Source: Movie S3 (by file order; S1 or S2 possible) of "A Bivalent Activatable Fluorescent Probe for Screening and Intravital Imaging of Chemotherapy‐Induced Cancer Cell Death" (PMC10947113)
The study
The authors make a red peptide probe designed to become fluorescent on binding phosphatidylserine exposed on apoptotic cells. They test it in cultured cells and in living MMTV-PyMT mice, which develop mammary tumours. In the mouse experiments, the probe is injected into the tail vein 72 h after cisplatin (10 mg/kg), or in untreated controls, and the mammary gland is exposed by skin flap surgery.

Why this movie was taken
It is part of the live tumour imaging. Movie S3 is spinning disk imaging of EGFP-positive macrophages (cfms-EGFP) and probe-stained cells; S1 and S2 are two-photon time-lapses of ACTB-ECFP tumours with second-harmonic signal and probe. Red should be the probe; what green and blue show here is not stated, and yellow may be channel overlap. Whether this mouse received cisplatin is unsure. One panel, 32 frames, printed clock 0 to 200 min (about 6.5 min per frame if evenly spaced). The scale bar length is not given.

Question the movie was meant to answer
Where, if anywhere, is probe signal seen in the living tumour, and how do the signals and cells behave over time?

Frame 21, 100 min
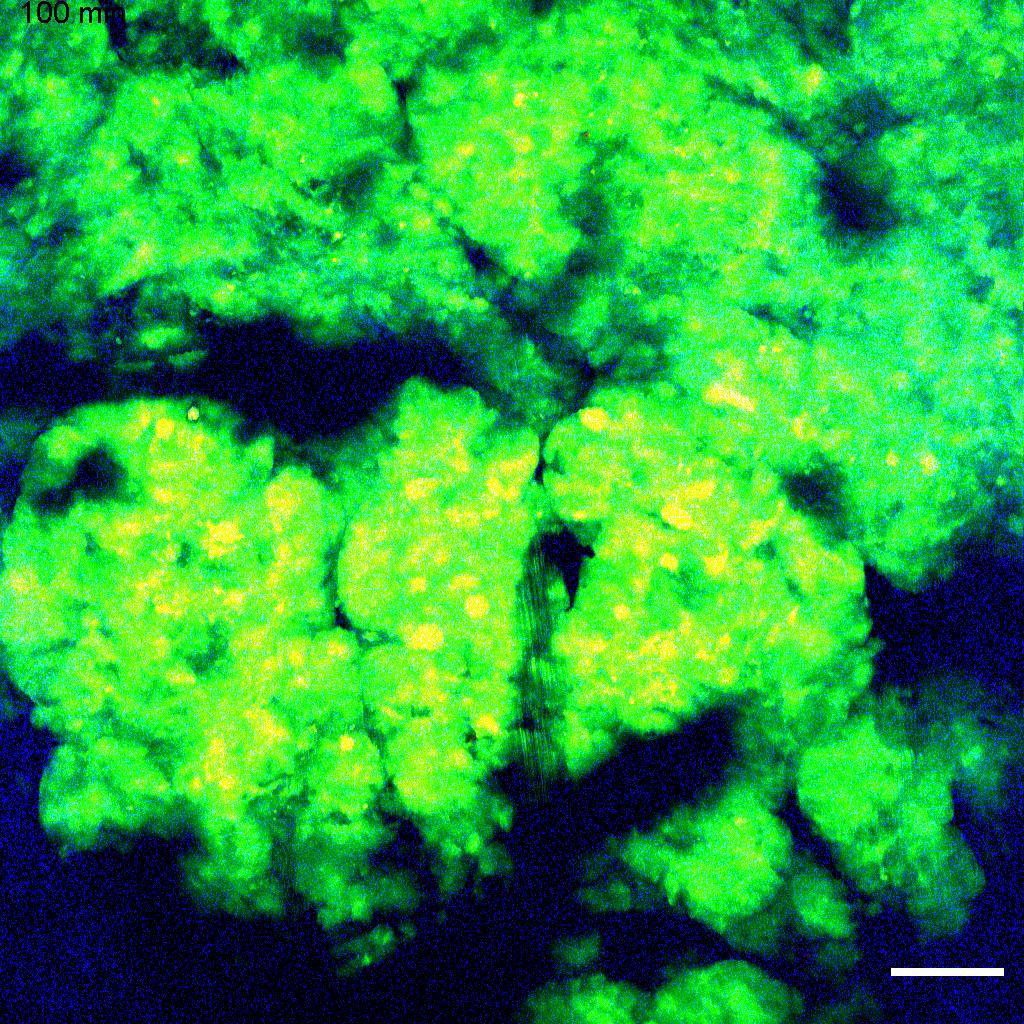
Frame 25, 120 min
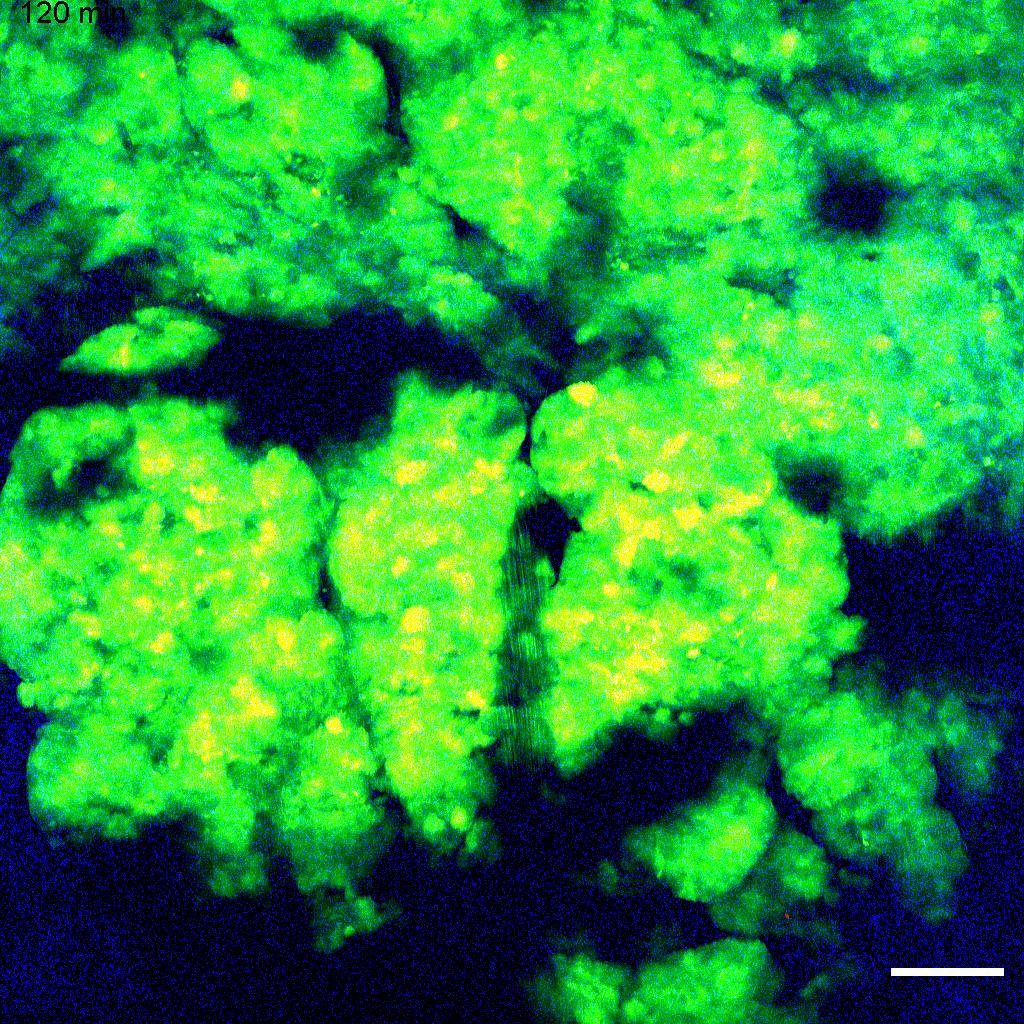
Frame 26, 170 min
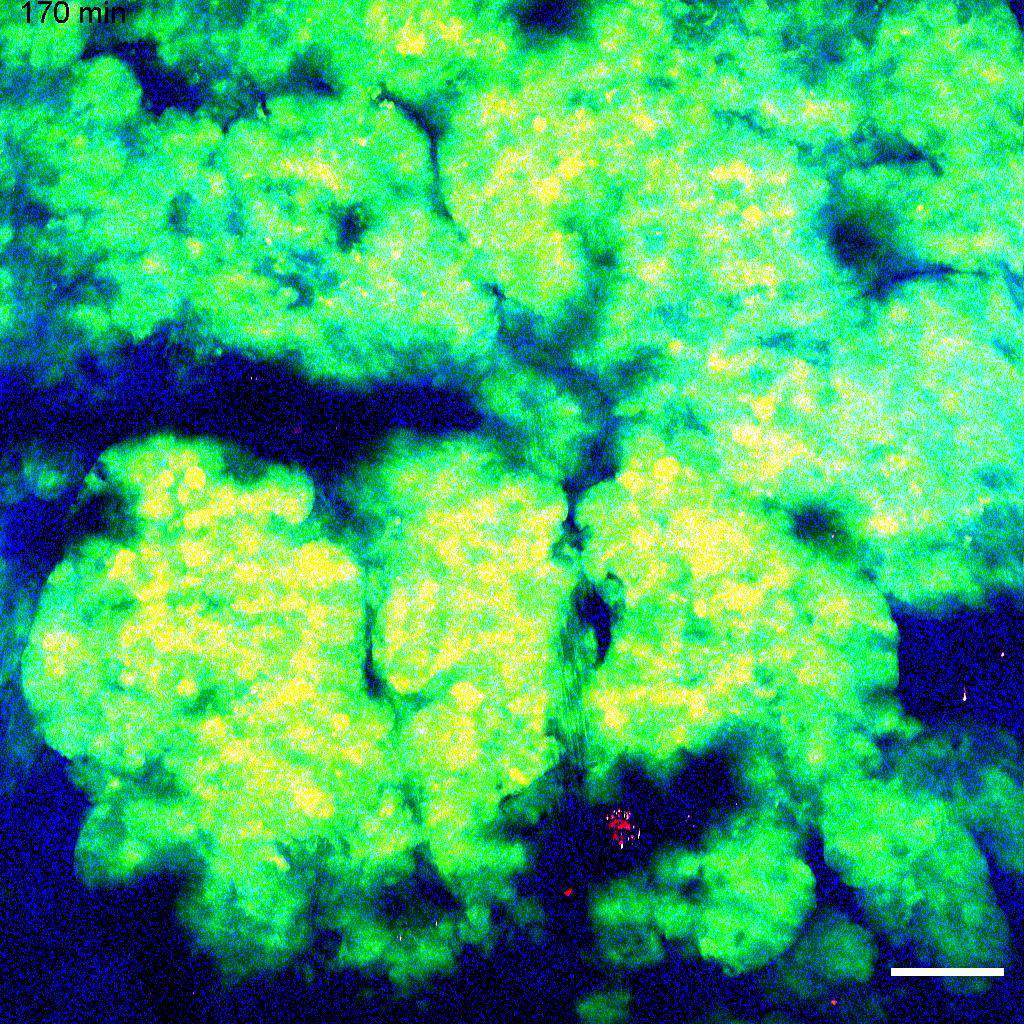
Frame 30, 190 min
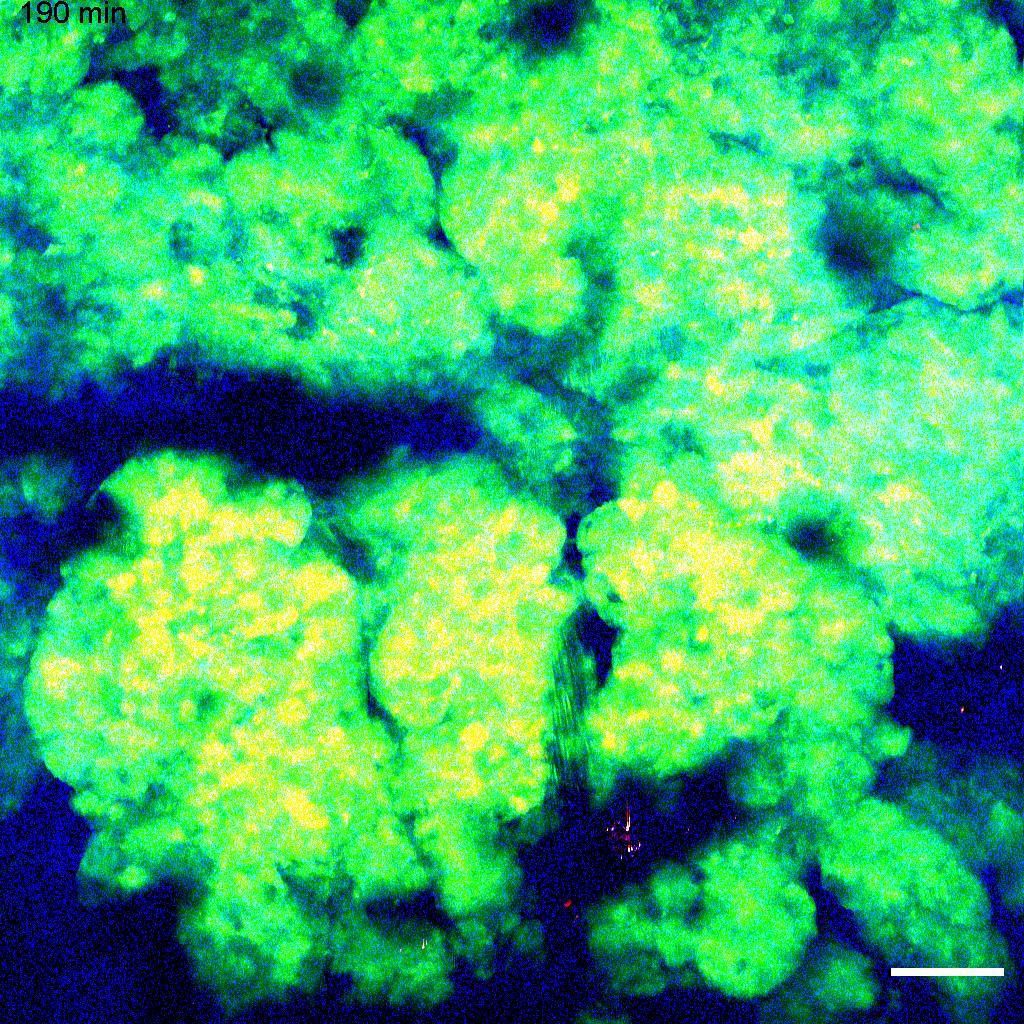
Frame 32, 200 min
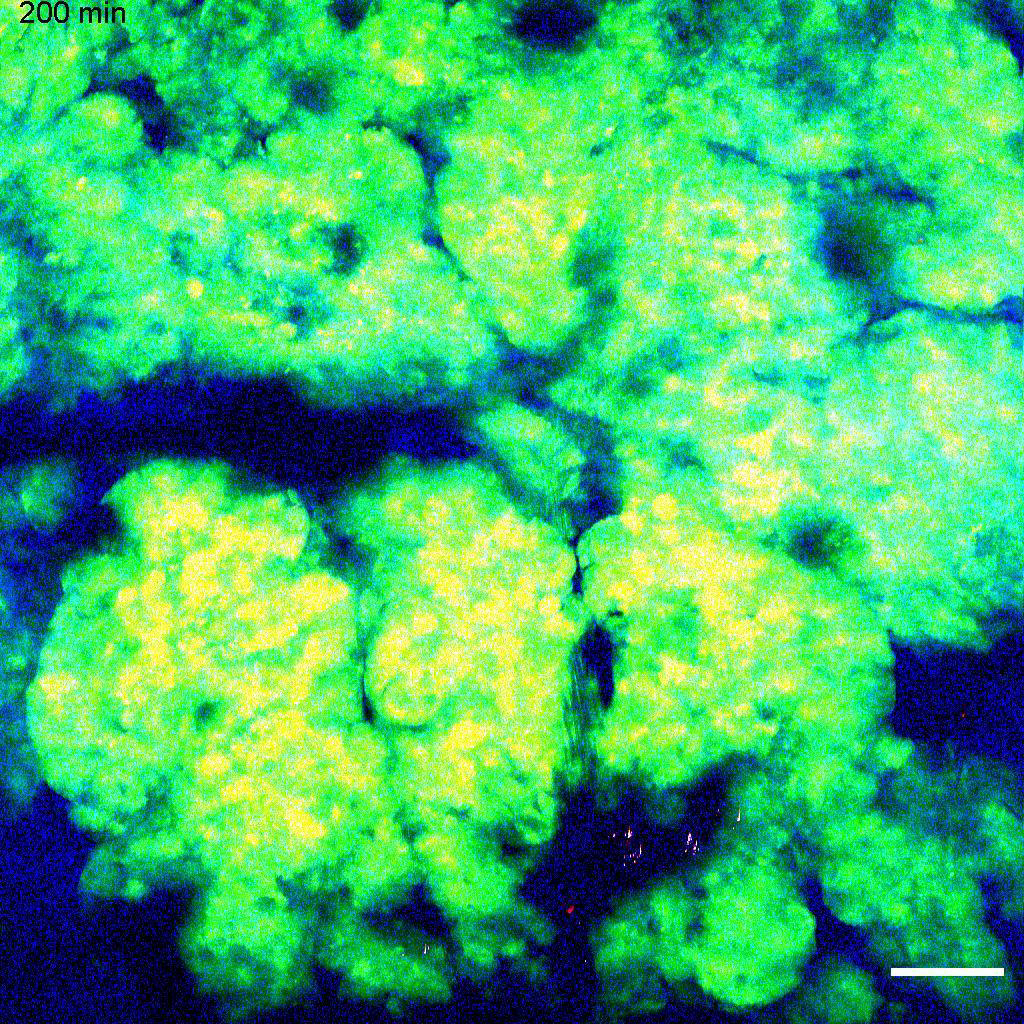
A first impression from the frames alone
Probe-dominant core dims while its ring of multi-signal puncta persists, and a second cluster then appears. At 170 min a roughly cell-sized object has a probe-dominant core among puncta bright in all channels. The core fades at each step and has almost vanished by 200 min, while the puncta remain. A second cluster appears nearby at 195 to 200 min, and no particle is seen travelling between the two. Selective core loss is unexpected for one uniformly labelled aggregate, and a neighbouring tiny probe-only spot keeps its signal. The object could be a dying cell or phagocyte with a bleachable probe-stained body and autofluorescent or pigmented granules (lipofuscin, haemosiderin), probe crystals, or laser-induced damage. The second cluster could be the same kind of material entering the plane, or new photodamage.

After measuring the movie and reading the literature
Glittering specks in tumour gap: probable laser effect
In one gap of one living mouse breast tumour, a cell-sized red object fades over 30 minutes while sparkling specks around it mostly stay and a second patch grows from a faint speck nearby; because similar specks flare up in the untreated mouse, a laser effect on absorbing material is more likely than cell biology, though the cause was not tested.

What was not tested comes first: laser power, depth, spectra, uninjected tissue and tissue stains are unavailable, so the cause below is inferred. The fading object and the second cluster were each seen once, in one movie.

In the last seven frames of the cisplatin movie, a cell-sized object (~15-18 um) sits in a dark gap below the right lobule. Its red body loses about 88% of its background-corrected signal in 30 minutes, while red in neighbouring tissue stays level. Bright specks around it, visible in every channel, mostly hold their places: 59 of 95 recur in the next frame, against about 16 when the pattern is rotated. Two details need correcting. The second cluster grows at a speck already present in all five earlier frames. The small red-only spot survives but loses roughly 20-40%.

The best reading is emission or damage at fixed absorbing material, such as debris, blood or pigment, under the two-photon laser (about 60%). The main support is the untreated mouse: its movie goes from 0-2 similar specks per frame to 18, 28, 29 and 10 in frames 8-11, with long streaks. The specks are thus not specific to cisplatin. Specks are taller than wide in 66 of 81 sightings in the main movie and 95 of 135 in the untreated one, but only 13 of 43 in the spinning-disk movie.

Several measurements weaken this. Plain noise in the gap is also stretched vertically (85 taller, 32 wider of 167), so shape alone does not prove a flash. Summed tail signal shows no direction; only the few long streaks lean upward, 3 of 4 and 7 of 10. Recurring sites also suit stable granules in a dying cell or phagocyte (~20%). That mouse also received probe, so probe aggregates are not excluded.

The core's fading may be bleaching (~50%) or focus change (~35%): nearby structure similarity falls to 0.75 and new cells come into view. The start falls in an unrecorded 50-minute gap.

The paper does not report this in its text, Fig. 5, graphical abstract, Fig. S17 or legends; it describes minimal photodamage and stable signal for over 3 h. Separately, all seven untreated frames labelled 170-200 min are pixel-identical to those labelled 80-110 min; the reason is unknown, but they are not independent late controls.

Growing bright spots under repeated multiphoton scanning are known from brain (PMC4208781). This is an imaging caution, not new biology.

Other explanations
1) Focus drift (~35% for the core; ~15% as sole cause of everything). For: uneven tissue shift, 17 vs 33 px; nearby similarity falls to 0.75 by frame 32 and rounded ECFP shapes enter the plane. Against: most puncta stay at their sites (59 of 95) and the second seed was already in plane. Not excluded: core and puncta may lie at different depths.
2) Dying cell or phagocyte with stained body and stable autofluorescent granules (~20%). For: ~15-18 um size, red-only core, recurring sites. Against: no ECFP in the core; similar puncta in untreated tissue. No macrophage label in this movie, so cell identity is untestable. It could also be the absorbing target.
3) Probe crystals or aggregates (~7%). Against: equally strong in SHG and ECFP channels. The untreated mouse also received probe, so it does not exclude this.
4) Compression or detector noise (<5%). Against: 0 puncta on dark ground in frames 20-25 against 9-16 in 26-32 (gain also changed at frame 26), and site recurrence above rotated control.

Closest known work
Nearest, opened: PMC4208781. Repeated multiphoton scanning of brain, in vivo and ex vivo, yields bright spots growing in number and size; authors propose low-density plasma, carbon particles and bubbles, and note pigments may contribute. Same: spots appear and multiply with scanning. Differs: label-free brain, known power series, no streaks and no fading red core. Opened: PMC9643501: amplified femtosecond pulses make bubbles in medium, far stronger pulses, weak parallel. Abstract only: PMC5517475 (unpredictable signal bursts) and PMC10939229 (photodamage monitoring). Left as new: only one uncontrolled instance of a fading core among persistent puncta. Eight searches found no match; that is a limited search.

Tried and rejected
First tri-channel detector fired mainly on bright tissue (1843 hits in frame 1) and was discarded. A component count returned the whole window through a masking slip; only its FWHM columns are usable. One script returned nothing, rerun as a check. Movie 1 counts of 54 and 38 in frames 9-10 included red-burst columns; excluding them gives 28 and 29. Summed tail direction was indecisive. My earlier argument that one-pixel width proves a flash is withdrawn: noise is also vertically stretched. The green-noise shape control is contaminated (mean height 12.75 px) and unused. Duplicate-frame test: none in the main movie, exact copies in Movie 1.

